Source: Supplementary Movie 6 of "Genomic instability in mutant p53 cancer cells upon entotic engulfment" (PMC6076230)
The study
The authors mix human cancer cells that differ in p53 status (mutant p53 or p53 knocked out), each labelled with a different fluorescent protein, and film cell-in-cell structures, in which one cell (the internal cell) is enclosed in another (the host), to follow both cells over time.

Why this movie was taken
It is one of a set of time-lapses following A431 cells after engulfment. Live A431 co-culture in a glass-bottom dish, single panel, widefield fluorescence. Green is eGFP and red is mCherry; they label whole cells and mark the two populations, not a cell state. The host is green; the internal cell appears red in the frames, although the supplement's description calls it green. The p53 status of the host and internal cell is not stated for this movie. The methods give one image every 10 min for up to 72 h, but the interval between the 24 frames in this file is uncertain. No clock or scale bar is visible.

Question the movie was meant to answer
What happens to the host cell and to the internal cell over time after engulfment?

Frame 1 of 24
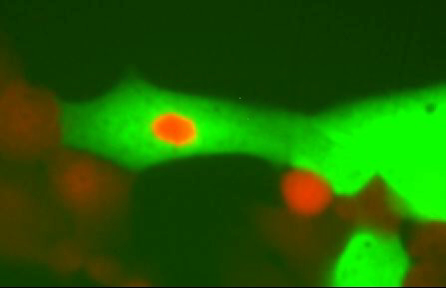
The system is a mixed culture of A431 epidermoid carcinoma cells, in which a live cell can end up inside a neighbour. In entosis, the best-known route, RhoA/ROCK-driven contraction helps one cell push into the other. In A431 co-cultures, however, mutant p53 hosts were reported to extend protrusions around live neighbours, and only about half of the captives died (PMC12218370). The captive sits in a vacuole of host membrane, where it may be digested, divide or escape, and the host may fail in division or die. The film asks which partner prevails here. eGFP and mCherry report only population identity, and p53 status is not given.

Engulfment appears already complete at the start: a spread, elongated eGFP host surrounds a compact, strongly mCherry-positive body. The body leaves a deep hole in the host's eGFP, so it displaces host cytoplasm and is very probably inside rather than lying on top. The host is stretched between neighbours with an intact outline, so it looks viable and adherent. The internal cell is smooth and unfragmented but small, perhaps compressed or already shrinking. mCherry resists acid and proteolysis and is saturated here, so its brightness does not prove life. A second, rounded mCherry cell presses against a much brighter eGFP cell or group; it is in contact, not visibly enclosed.

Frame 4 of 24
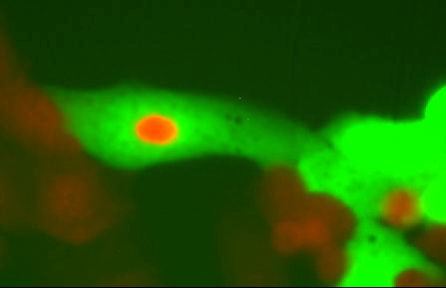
The engulfed pair is fairly stable over this interval: the host keeps the mCherry cell enclosed without fragmentation, escape or division. The internal cell stays smooth, turning slightly and shifting a short way along the host, but its outline already covers about 7% less area than in frame 1. It may be slowly losing volume, by water loss, compression or early breakdown. The host reshapes its edge against the mCherry neighbours. Small dark spots in the host cytoplasm are probably ordinary vesicles or vacuoles.

The more active change is next door. The rounded mCherry cell noted earlier was probably in mitosis rather than being drawn in: by frame 2 two bodies occupy its place, and by frame 3 they are dimmer and flattened against the eGFP cells, as daughters respreading would be. Its brightness therefore probably reflected rounded thickness. In frame 4 another round mCherry cell lies among the eGFP cells with a mixed-signal rim; it may be rounding for division, overlapping them or starting to be engulfed. The very bright eGFP cells also contract into rounded margins, exposing a boundary with the host.

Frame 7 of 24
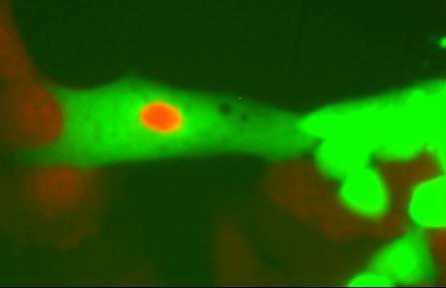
The host still carries its captive without visible harm to itself. It stays spread and keeps remodelling its adhesions, broadening at the end away from the bright eGFP cells and sending a thin extension beside the mCherry neighbours there. The internal cell remains smooth and only tilts and drifts slightly; it shrinks very little in this interval but is now about 10% smaller in outline than in frame 1. There is still no fragmentation, division or escape. One dark spot in the host cytoplasm, well away from the captive, has enlarged a little. It is probably a swelling or fusing vacuole, and nothing links it to digestion of the internal cell.

The neighbours keep cycling. The round mCherry cell from frame 4 is replaced by two round bodies in frame 5, then by flat, dim mCherry cytoplasm between the eGFP cells. This favours division and respreading over the possible engulfment I raised. An eGFP cell below also rounds up in frames 5 and 6, and two bodies lie near its place by frame 7, probably another division. The host itself has not rounded up for mitosis.

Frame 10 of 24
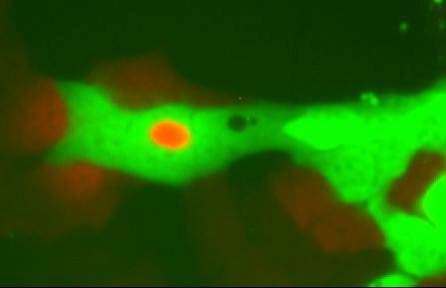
The host keeps its captive but is now remodelled from outside. In frame 8 two round mCherry bodies lie at its upper edge, where a flat mCherry neighbour had been, probably daughters just after division. By frame 9 an mCherry cell indents that edge, then dims and spreads along it, as a respreading daughter would. The host yields: its thin extension retracts, its upper margin becomes concave and its cytoplasm bulges on the opposite side. Its brighter eGFP around the captive probably reflects a thicker cell body, not new expression.

The internal cell moves with this bulk and stays smooth, but its slow shrinkage goes on: its outline is now about 16% smaller than in frame 1, with its oval proportions little changed. Even loss on both axes fits volume loss or gradual breakdown better than a simple tilt. The host's separate dark vacuole keeps enlarging, which makes real swelling, by fluid uptake or vesicle fusion, more convincing; whether it reflects stress is unknown.

The rounded, very bright eGFP neighbours flatten and reconnect with the eGFP cells below, showing that their contraction was reversible.

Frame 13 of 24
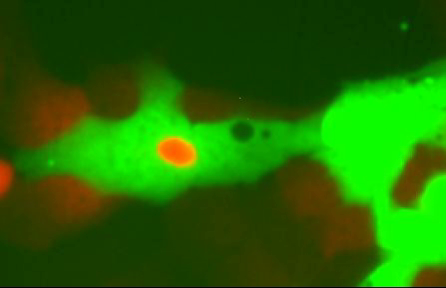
The host is actively spreading again. A thin eGFP sheet arches over the upper mCherry neighbours in frame 11, then fills in and lengthens as a broad protrusion between them by frame 13. This is probably an actin-driven lamella with cytoplasm following. At the far end the host narrows to a tail between mCherry cells. Carrying a captive has therefore not stopped its motility.

The internal cell tilts and shifts a little and stays smooth. It shrinks only slightly further, with no fragmentation, division or escape visible.

A faint seam beside the captive, with notches at both margins and dimmer eGFP beyond it, suggests that what I called one elongated host is probably two abutting eGFP cells. The dark vacuole, now growing little if at all beside a smaller one, would then belong to the neighbour and say little about the host's stress.

The very bright eGFP neighbours retract their pointed tip and bunch into a thicker mass again, another contraction after spreading.

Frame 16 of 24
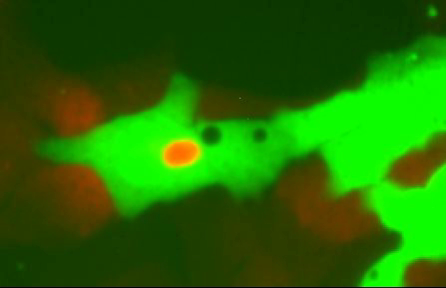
The host is still motile and intact, and is now pulling itself into a more compact shape. Its broad upper protrusion narrows and shortens, its tail retracts and then re-extends, and a new pointed foot pushes down between the mCherry neighbours in frames 15 and 16. Its eGFP brightens as the body gathers, probably through actomyosin contraction thickening the cell rather than new expression.

The internal cell swings to the opposite tilt, probably turned passively by host cytoplasm, and keeps its smooth outline. It has continued to shrink and now covers nearly a quarter less area than in frame 1. In other cell-in-cell pairs, dead captives shrink as they are broken down (PMC5505699), but a live cell losing water would look the same. There is no division or release.

The seam and opposing notches persist beside the captive, strengthening the two-cell reading. The vacuolated eGFP neighbour shortens as a very bright eGFP cell extends along it. Its large vacuole moves toward the seam without clear further growth, while the smaller one swells. The large vacuole now lies close to the captive, but probably across the cell boundary, so proximity does not imply fusion.

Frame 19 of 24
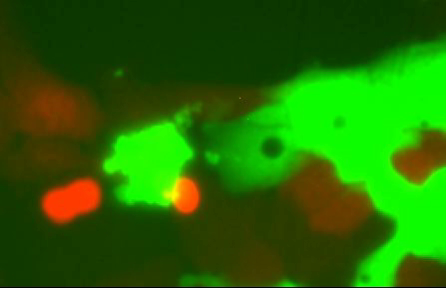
The host rounds up with its captive on board, probably for mitosis, and the division appears to go wrong. By frame 17 it has let go of its surroundings and become a near-perfect sphere, with the internal cell pressed flush against its edge as a lens. The gathering seen in frame 16 was therefore probably early rounding. The sphere is about 1.5 times as wide as the round eGFP neighbour of frame 6, far more than the captive's volume explains, so the host may be polyploid from an earlier failed division. In frame 18 it bulges into three lobes, suggesting tripolar cytokinesis; a companion movie whose description reports tripolar division shows a similar three-lobed host. Fine blebs already fringe the lobes, however, and no DNA marker excludes dying from the start. By frame 19 the host is a ragged, knobbly mass beside small eGFP fragments, favouring death over blebbing daughters.

The internal cell now lies largely outside the eGFP mass, so it is probably being released, although a thin membrane could still cover it. It is no longer smooth: a small mCherry bud projects from it into the host.

The vacuolated eGFP neighbour separates and respreads, confirming two cells. An mCherry neighbour rounds into two lobes, probably dividing normally.

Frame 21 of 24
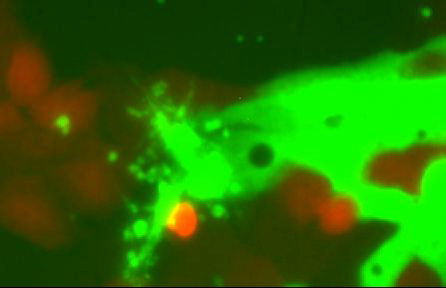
The host is now breaking apart, which strengthens the reading of cell death after its abnormal rounding and lobing. Its surface erupts into many small blebs in frame 20. By frame 21 the mass has split into a thick bright piece and a narrow strip, with spiky strands and rounded eGFP bodies around them. The pieces still hold eGFP, so their membranes have probably sealed, which fits apoptotic fragmentation better than lysis. The smooth-edged thick piece could still be a surviving daughter respreading, and no death marker decides this.

The internal cell outlasts this breakup as one compact body against the narrow strip, but it is not untouched. In frame 20 a separate mCherry bead lies within the host's ragged end while a small nub remains on the captive, so the captive has probably shed a fragment, by blebbing or by being pulled as the host tore. It has not spread or adhered, so exposure is not yet proven escape, and its eGFP overlap may be a remnant host layer.

The two-lobed mCherry neighbour is replaced by two flat cells, and another rounds and then probably divides, so the death is local. One eGFP fragment overlaps an mCherry neighbour, either resting on it or taken up.

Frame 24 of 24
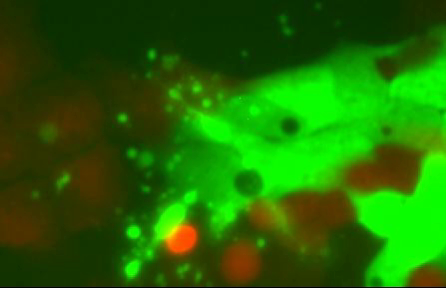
The host's breakdown continues, and its remains resolve into three main masses. The thick piece splits in frame 22 into an upper wedge and a rounder lower body, while the strip stays with the internal cell. Three masses recall the three lobes of frame 18, but the host was a single ragged mass in between, so failed tripolar daughters are possible rather than shown. By frame 24 the lower mass is ragged and the other two are compact ovals among rounded eGFP debris. This weakens my suggestion that the thick piece was a surviving daughter, although the upper oval's viability is unresolved.

The vacuolated eGFP neighbour advances a thin, dim sheet into the vacated space, probably by lamellar spreading once the host no longer blocks it. The eGFP fragment that moves with one mCherry neighbour loses about three quarters of its signal between frames 21 and 24, more than the general eGFP drop in frame 24, while other debris stays bright. This may reflect uptake and acid quenching of eGFP, or loss of focus.

The internal cell ends rounder and about a third smaller in outline than in frame 1, still against a host remnant. It has outlasted the host as a body, but its shrinkage and failure to spread or divide fit a dying or dead cell at least as well as a survivor.

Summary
In cell-in-cell structures, a host encloses a live neighbour in a vacuole; in other work the captive is digested, escapes or divides, or the host suffers. Here engulfment appears complete at frame 1. Times are given as frames because the interval is uncertain; the authors' description puts host death at 20 hours, which would suggest roughly an hour per frame if counted from the start. Through frame 16 the eGFP host carries its captive while remaining motile, remodelling protrusions as mCherry neighbours divide and crowd it. The mCherry internal cell turns and drifts with host cytoplasm and stays smooth, but its outline shrinks steadily, by nearly a quarter. An adjoining cell, first read as part of the host, proves to be a separate vacuolated eGFP neighbour.

By frame 17 the host detaches and rounds into an unusually large sphere, probably entering mitosis. It forms three lobes already fringed with blebs in frame 18, then becomes ragged (frame 19), blebs heavily (20) and splits (21). By frame 24 it is reduced to compact remnants and rounded eGFP debris, most consistent with death during or after abnormal division. The internal cell persists, largely exposed, beside one remnant. It buds in frame 19, probably sheds a bead by frame 20, and ends about a third smaller than it began. The vacuolated neighbour advances into the vacated space.

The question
The movie answers the question partly. The host's fate is fairly clear: it tolerates its captive through frame 16, rounds in frame 17, perhaps attempts a tripolar division in frame 18, and breaks down in frames 19–24. Mitosis and the form of death remain inferred without DNA or death markers, and one compact remnant could still be viable. The internal cell's fate is less clear. It outlasts the host as one body, without division, and is probably at least partly released from frame 19. The authors' description says it also appears to be killed. Its shrinkage, shed bead and failure to spread agree with that, but no marker shows when, or whether, it died. One pair without a captive-free eGFP control cannot show that engulfment caused the host's death, nor reveal any effect of p53 status.

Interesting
1. The rounded host is about 1.5 times as wide as a rounded eGFP neighbour and then shows three lobes, suggesting a polyploid cell with extra centrosomes attempting multipolar division. In other tetraploid cells, p53 loss or mutation impairs centrosome clustering and raises multipolar mitosis (PMC3208627). The captive may instead obstruct the cleavage plane, or the lobes may be early death blebs. Moderate confidence in the large size, low in its cause. Film H2B and centrosome reporters in hosts with live captives, inert beads or none.

2. The internal cell shrinks slowly inside an apparently healthy host, without the break-up into beads seen in a companion movie of captive death. It could be losing water, being digested as a whole, or already dead; the mCherry is too saturated to show loss of protein. High confidence in the shrinkage, low in its cause. Add a viability dye, a caspase reporter and LC3 or LAMP1 markers, then follow released cells for longer.

3. eGFP debris lies over mCherry neighbours, and one fragment that moves with its neighbour fades by about three quarters in frames 21–24 while other debris stays bright. The neighbour may be clearing host remains and quenching eGFP in an acidic phagosome, although overlap or focus loss could look the same. Low confidence. Use confocal stacks, a pH-sensitive reporter in the host and phosphatidylserine blockade.

